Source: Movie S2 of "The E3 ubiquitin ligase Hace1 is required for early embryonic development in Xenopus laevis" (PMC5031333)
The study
The authors lower Hace1 in frog embryos with antisense morpholino oligonucleotides (MOs) and examine early development. One known target of HACE1 is the active form of the small GTPase Rac1.

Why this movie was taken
To compare the two sides of one living embryo during neurulation. At the four-cell stage, HACE1 MO (15 ng) was injected into the right dorsal blastomere and control MO (15 ng) into the left one, so the left side serves as an internal control. Another movie shows an uninjected embryo. The embryo lies dorsal side up in an agarose groove, which presses on it from the sides. Dorsal view, anterior to the top, so the embryo's right is on the right of the image. Ordinary colour stereomicroscope images, no fluorescent marker; the white dotted line marks the midline. Single panel. Imaging began at about stage 13-14, with an image every 5 min; it is unsure whether each movie frame is one such image. No clock or scale bar is seen in the frames supplied.

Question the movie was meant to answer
How does the dorsal surface change over time on each side of the midline, and do the two sides behave alike or differently?

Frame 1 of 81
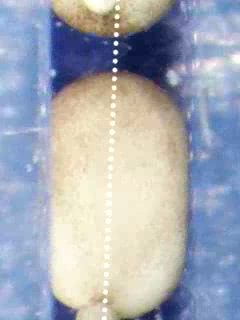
The embryo is a *Xenopus* early neurula whose dorsal ectoderm should fold into the neural tube, the future brain and spinal cord. Normally, neural plate cells and the mesoderm beneath them intercalate toward the midline, narrowing and lengthening the plate. Neural cells also constrict their apices and elongate, while the flanking ectoderm moves medially, so folds rise, meet and fuse. These movements depend on actomyosin and adhesion, which Rho-family GTPases including Rac1 help control. HACE1 tags active Rac1 for degradation, so losing it could leave Rac1 signalling too high or too long. Rac1 activity is not shown here; the movie tests only the outcome, comparing the Hace1-depleted right with the control-MO left.

At this point the plate is still broad and open. The dorsal surface is smooth, with no distinct raised folds or deep midline groove, and the cells' own pigment gives only faint mottling, slightly darker anteriorly. No clear left-right difference in folding is evident yet. At the posterior end, pale tissue protrudes next to a small pigmented notch at the midline, probably yolky endoderm at a blastopore that has not fully closed. The straight flanks reflect squeezing by the groove, so the body's elongated outline alone does not demonstrate convergent extension.

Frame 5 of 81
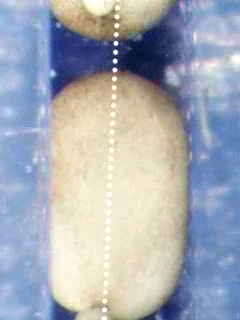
The neural plate is still flat and open, and neither side has begun visible folding. No ridge has risen on the control-MO left or the Hace1-depleted right, and no midline groove has formed, so any apical constriction is still too weak or too scattered to bend the sheet. If each frame is one 5-min image, only about 20 min have passed, so this does not yet show a delay on either side.

The dorsal surface is already spreading along the head-tail axis. From mid-body to the tail it slides backward by about 2% of body length, equally on both sides, while the head end stays in place. Toward the tail, the right surface also edges about 3% of body width toward the midline, with no matching movement on the left. Intercalating neural and mesodermal cells could begin narrowing and lengthening the plate this way, but rounding, rolling or settling in the groove could do the same. The slightly clearer anterior mottling is mostly image sharpness, not evidence of pigment concentrating in constricting apices.

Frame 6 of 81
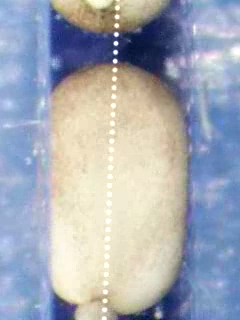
The neural plate stays open and essentially unchanged over this interval. The embryo, its neighbour in the groove and marks in the agarose all move together by about the same amount, so the dish or camera shifted and the embryo did not crawl or extend its head end. The anterior margin and the posterior notch keep almost the same spacing, so this step adds no firm support for the slight lengthening suggested earlier.

Neither the control-MO left nor the Hace1-depleted right has raised a fold, and the midline has not sunk into a groove. Cells may already be intercalating or beginning to constrict their apices, but not strongly enough to bend or visibly narrow the plate. With the control side also still flat, there is no basis yet for calling the Hace1-depleted side delayed. The pale tissue still protrudes at the posterior notch, consistent with a blastopore that has not fully closed.

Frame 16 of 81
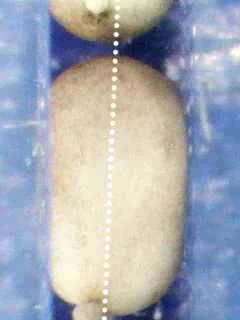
The embryo is lengthening along its head-tail axis while the neural plate remains open and without folds. The head margin advances by about 3% of body length and the tail end stays in place, and marks in the agarose barely move, so this is not dish drift. The dorsal surface stretches unevenly: tissue at mid-body slides headward by about 4-5% of body length, tissue near the tail hardly moves. In the posterior half the right surface also moves toward the midline by about 8-9% of body width, and the left by about 1%, so the back narrows as it lengthens.

This is the pattern expected of convergent extension. In other *Xenopus* neurulae, posterior cells intercalate and push the anterior plate forward (PMC9340557). Intercalation itself is not visible here, and the unequal sides suggest some roll toward the left as well.

The Hace1-depleted right clearly takes part in this posterior movement. Neither side has a distinct fold or a midline groove. The head end looks slightly darker, perhaps from pigment concentrating as apices shrink, although altered tone and surface tilt could also explain it. A side-specific folding defect cannot yet be judged.

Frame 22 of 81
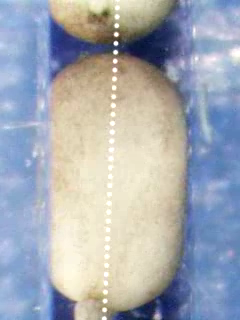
The dorsal surface is sliding headward in a graded way, which fits continued convergent extension of the posterior plate. Mid-body tissue moves about 4-5% of body length toward the head, but tissue near the tail only 1-2%, so the surface between them stretches by about 6%. The two sides of the posterior back also draw together by about 5% of body width, more from the right. A small pigmented patch just right of the midline is carried toward the anterior margin faster than the margin advances, so dorsal tissue passes over the head end. Tipping alone would not stretch and narrow the back together. In other *Xenopus* neurulae the anterior plate is pushed forward and downward by posterior extension (PMC9340557), and probably that happens here. The outline itself hardly lengthens, because the tail end also moves slightly forward.

Folding has still not visibly begun on either the control-MO left or the Hace1-depleted right. Uneven pigment across the anterior plate forms no raised ridge, and no midline groove has appeared. With the control side also flat, there is still no evidence that Hace1 loss delays folding.

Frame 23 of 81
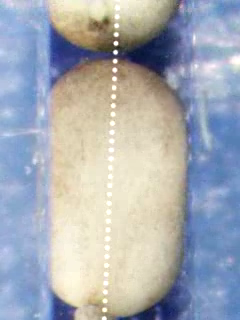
The neural plate stays open and without folds, while its surface keeps sliding headward. The embryo, its neighbour and the agarose marks shift tailward together because the dish or camera moved, so the embryo did not retreat. Against the agarose, the dorsal surface at mid-body still moves toward the head by almost 1% of body length, and the surface near the tail by about half as much. In the posterior half both sides also edge toward the midline by a similar small amount. This single step therefore fits the slow stretching and narrowing seen before, although the head-to-tail outline does not measurably lengthen.

Neither the control-MO left nor the Hace1-depleted right has raised a fold or formed a midline groove. Early apical constriction may be under way without yet bending the sheet. As the control side has not folded either, a delay from Hace1 loss still cannot be judged.

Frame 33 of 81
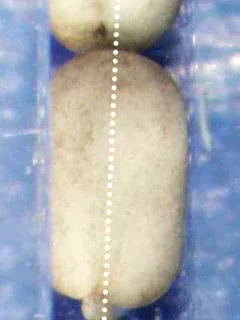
The first plausible sign of neural fold formation appears on the control-MO left. Through the anterior half of that side, a faint streak of pigmented tissue becomes a darker lengthwise band between midline and flank. The left surface there moves about 6% of body width toward the midline, while the matching Hace1-depleted right makes no medial advance and has no band, its pigment scattered close to the flank. Left neural cells may be constricting their apices and concentrating pigment as flanking ectoderm follows. This is the first left-right difference, but not yet evidence of a delay: tissue just right of the midline also shifts slightly rightward, so a small twist of the head half could add to it.

The posterior half behaves differently. There both sides converge almost equally, each by about 5-7% of body width, so the Hace1-depleted right is not lagging. Mid-body tissue slides headward two to three times as far as tissue near the tail, so the back stretches even though the outline gains little length, with head and tail ends both advancing until the head meets the neighbour. This fits posterior convergent extension better than whole-body sliding. Faint lengthwise shading near the posterior midline could be a beginning groove, but neither side has a clearly raised fold.

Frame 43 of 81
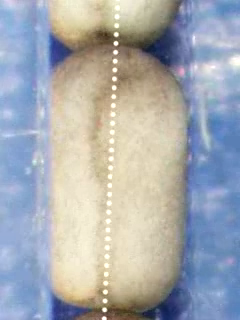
The control-MO left side is now forming and moving a neural fold edge in the head half, while the Hace1-depleted right has none. The faint left band gathers into a narrow, dark, sharp-edged line that moves steadily toward the midline and sharpens most late in the interval. It curves forward to the pigmented head patch and continues backward as a fainter border beside the midline. Neural cells along it are probably constricting their apices, concentrating pigment and hinging the sheet, as the smooth pale ectoderm behind follows medially by about 8-10% of body width.

The matching anterior right advances only 2-4%, with diffuse pigment and no line. Because it too is moving toward the midline, a simple roll cannot explain the left's advance. Nearer the tail, however, the two sides converge at similar rates, the right slightly faster. The right is therefore not immobile: its lag is confined to the head half. This fits impaired anterior folding without Hace1, perhaps through excess active Rac1, though delay and failure cannot yet be separated.

The embryo lengthens slightly at both ends. The protruding posterior tissue shrinks from view, through blastopore closure or as an approaching neighbour presses or hides it.

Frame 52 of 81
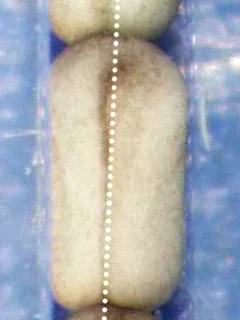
The control-MO left fold has now nearly reached the midline, while on the Hace1-depleted right the anterior tissue has begun moving medially but shows only the first broad hint of a fold. The left fold's dark edge advances steadily, straightens and narrows the pigmented strip beside the midline. Along the posterior half it already lies at the dotted line, which hides whether a groove remains there. Neural cells are probably still constricting their apices in the darkening strip as the pale left ectoderm moves over or toward it.

The anterior right surface, slow until now, speeds up in this interval and advances about 7% of body width, close to the left's 8%. Late on, a paler, smoother zone spreads in from the right flank, leaving a soft oblique border with the tan plate, but no sharp fold edge. Tissue speed has thus nearly matched the left before a fold shape appears, which favours delayed folding over complete failure. Posteriorly both sides keep converging alike.

Pigment also darkens at the head patch and spreads rightward as speckles, consistent with some apical constriction there. The embryo lengthens by about 4%, mainly headward, as surface tissue stretches from the tail forward.

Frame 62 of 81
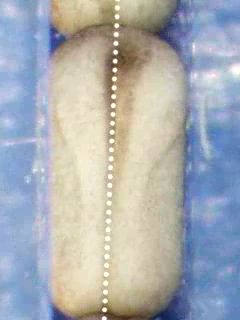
The Hace1-depleted right side is now folding, well behind the control-MO left. The soft border on the right sharpens steadily and moves toward the midline, narrowing the exposed plate there to a tan wedge that tapers out near mid-body. Flanking ectoderm moves medially at similar speed on both sides as the plate narrows. The right reaches roughly the state the left showed near frame 43, so folding is delayed rather than abolished. Excess active Rac1 could slow it, but the control side's pull might also help drag the right along.

The left fold creeps the last short distance to the dotted line, which hides any contact or fusion. Anterior speckles gather into a compact dark patch, consistent with apical constriction and the right fold advancing around it.

The embryo lengthens by about 7%, almost all of it at the head; the apparent backward step of the tail is a dish shift. Anterior dorsal tissue moves headward about four times as far as tissue near the tail, as continued axis extension would produce. Oblique creases appear on both flanks. The uninjected embryo forms the same pair, so they are a normal feature of this stage, probably the outer borders of the folds, although the groove could accentuate them.

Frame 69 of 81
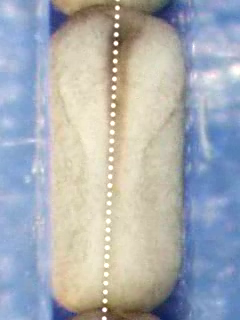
The Hace1-depleted right fold is catching up while the control-MO left edge has almost stopped, already resting at the midline. The right edge advances steadily, fastest in the head half, where the exposed plate shrinks by a third to a half and the wedge becomes a narrow, nearly parallel strip. Flanking ectoderm is probably still being drawn medially as neural cells narrow the plate. In the head half the right tissue now moves medially faster than the left, so most of this closure comes from the right's own advance, though tension across the plate could still help. This supports delay over failure. A pigmented strip remains beside the dotted line, either plate still exposed or a darkly pigmented seam, with no visible fusion there.

The embryo lengthens by about 6%, nearly all headward, while anterior dorsal tissue moves forward three to four times as far as tissue near the tail, alike on both sides. Axis extension is therefore probably carrying the head patch and flank creases toward the front margin, with some tissue passing over the head end. The creases sharpen and draw inward on both sides, which fits the outer borders of the converging folds better than buckling fixed by the groove wall.

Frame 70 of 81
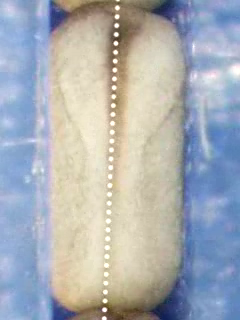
The Hace1-depleted right fold makes no advance clear enough to count over this single step, so a narrow pigmented strip remains just right of the midline. The edges of that strip keep almost the same spacing through the head half, and the control-MO left fold stays beside the dotted line. This does not mean right-side closure has stalled: surface tissue on both sides still edges toward the midline by well under 1% of body width, in line with its recent slow progress.

The clearest movement is along the axis. The curved front of the right fold, where it borders the dark head patch, and the creases on both flanks move forward by about 1% of body length, while tissue near the tail moves about a quarter as far and the agarose marks stay fixed. The back is therefore still stretching, as axis extension would do, with tissue carried over the head end. Both sides share this movement, so it does not point to Hace1 loss. The dotted line still hides any fusion.

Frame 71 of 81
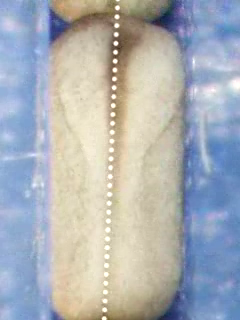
The pigmented strip on the Hace1-depleted right stays narrow, and this step shows almost no visible folding. The embryo, the neighbour at its head and the agarose marks all shift tailward together, so the dish or camera moved. Because the dotted line did not follow this shift, the strip is better judged by its own two edges, which keep nearly the same spacing. Any narrowing in the head half is too small to trust over one frame. The control-MO left edge also holds its place at the midline.

Against the agarose, the front dorsal tissue and both flank creases move headward by about 1% of body length, but tissue near the tail only about a quarter as far, equally on left and right. The embryo is therefore not creeping forward as one piece; its back keeps stretching, consistent with ongoing axis extension, and in the posterior half both sides still edge inward. The tail end now lies at the edge of view, so the body's total length cannot be read. The right's slow closure probably continues below what one frame can show.

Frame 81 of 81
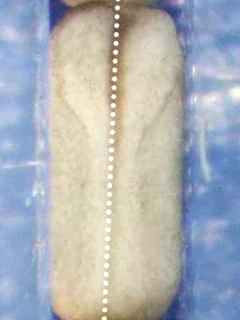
The Hace1-depleted right fold keeps closing slowly, and the movie ends with a thin pigmented strip to the right of the midline. In the head half, the strip narrows by perhaps a sixth to about an eighth of body width, mostly as its right edge advances, while the control-MO left edge stays beside the dotted line. Flanking tissue now moves medially by similar amounts on both sides, so the right no longer lags in speed. Whether the strip is still an open groove cannot be told: the uninjected embryo keeps a similar dark midline seam long after its folds come together, and the dotted line hides the contact.

Anterior dorsal tissue moves headward about 10% of body length against about 2% near the tail, on both sides, so the back continues to stretch as axis extension would produce, carrying the creases and the taper of the strip forward. The tail lies at the edge of view, leaving total length unmeasured.

Overall, both sides fold, but the anterior right starts later; the posterior right converged with the left throughout. This is consistent with Hace1 supporting timely anterior folding; excess active Rac1 remains a possible cause, untested here.

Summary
Neurulation turns the flat neural plate into a tube. Posterior neural and mesodermal cells intercalate toward the midline, neural cells constrict their apices, and flanking ectoderm moves medially until the folds meet. Times assume one 5-min image per frame, which is unconfirmed. Until about frame 23 (under 2 h) neither side folded, but the back was already stretching headward and narrowing in its posterior half, as in convergent extension; the right took part fully. A pigmented band appeared on the control-MO left by frame 33 (about 2.7 h) and was a sharp fold edge by frame 43 (3.5 h). It was near the midline by frame 52 (4.3 h). The anterior Hace1-depleted right sped up only near frame 46, showed a soft border by frame 52, folded clearly by frame 62 (5.1 h), and still bordered a thin pigmented strip at frame 81 (6.7 h). The embryo became roughly a quarter longer by frame 69, mostly headward, although the groove may contribute. Cell intercalation, Rac1 activity and fusion were not seen directly.

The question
The two sides behave differently in the head half and much alike behind it. Anterior left tissue moves medially from about frame 25, the matching right at similar speed only about 15-20 frames later (roughly 1.5 h). In the uninjected embryo the two sides speed up together, within about five frames, so this lag is more than that embryo's asymmetry. Posteriorly the right converges from the start and never falls behind. Frame 43 shows a left fold without a right counterpart, and frames 62-69 the right catching up. The movie therefore answers clearly for this embryo that anterior folding is delayed rather than abolished on the right. It answers only partly whether Hace1 loss is the cause, because there is one embryo, no lineage tracer or rescue, and possible influence from twist, the groove or natural variation. Final closure cannot be judged, since the dotted line hides contact and the uninjected embryo also keeps a dark midline seam.

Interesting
1. The Hace1-depleted right lags in anterior folding but not in posterior convergence. In other *Xenopus* embryos convergent extension is confined to the posterior plate, while apical constriction acts later and throughout it (PMC9340557). Hace1 loss may therefore affect apical constriction more than intercalation, or the injected cells may lie mostly anteriorly. Confidence is low to moderate. A lineage tracer with membrane and F-actin markers could compare apical area and neighbour exchange on each side, with MO-resistant *hace1* or mild Rac1 inhibition as rescue tests.

2. The left fold nearly reaches the midline while the right is barely folding, so one side can probably fold largely without its partner. Confidence is moderate, since tension across the plate is unseen. Cutting along the midline, or laser ablation with recoil measurements, could test this.

3. Oblique creases appear on both flanks by frame 62 and move inward together, despite the unequal fold edges. The uninjected embryo forms the same pair, so they are normal and seem little affected by Hace1 loss. They may mark outer fold or neural crest borders; confidence is low to moderate, as every embryo was squeezed in a groove. Imaging without side pressure, then staining for *snail2* and *sox2*, would help.

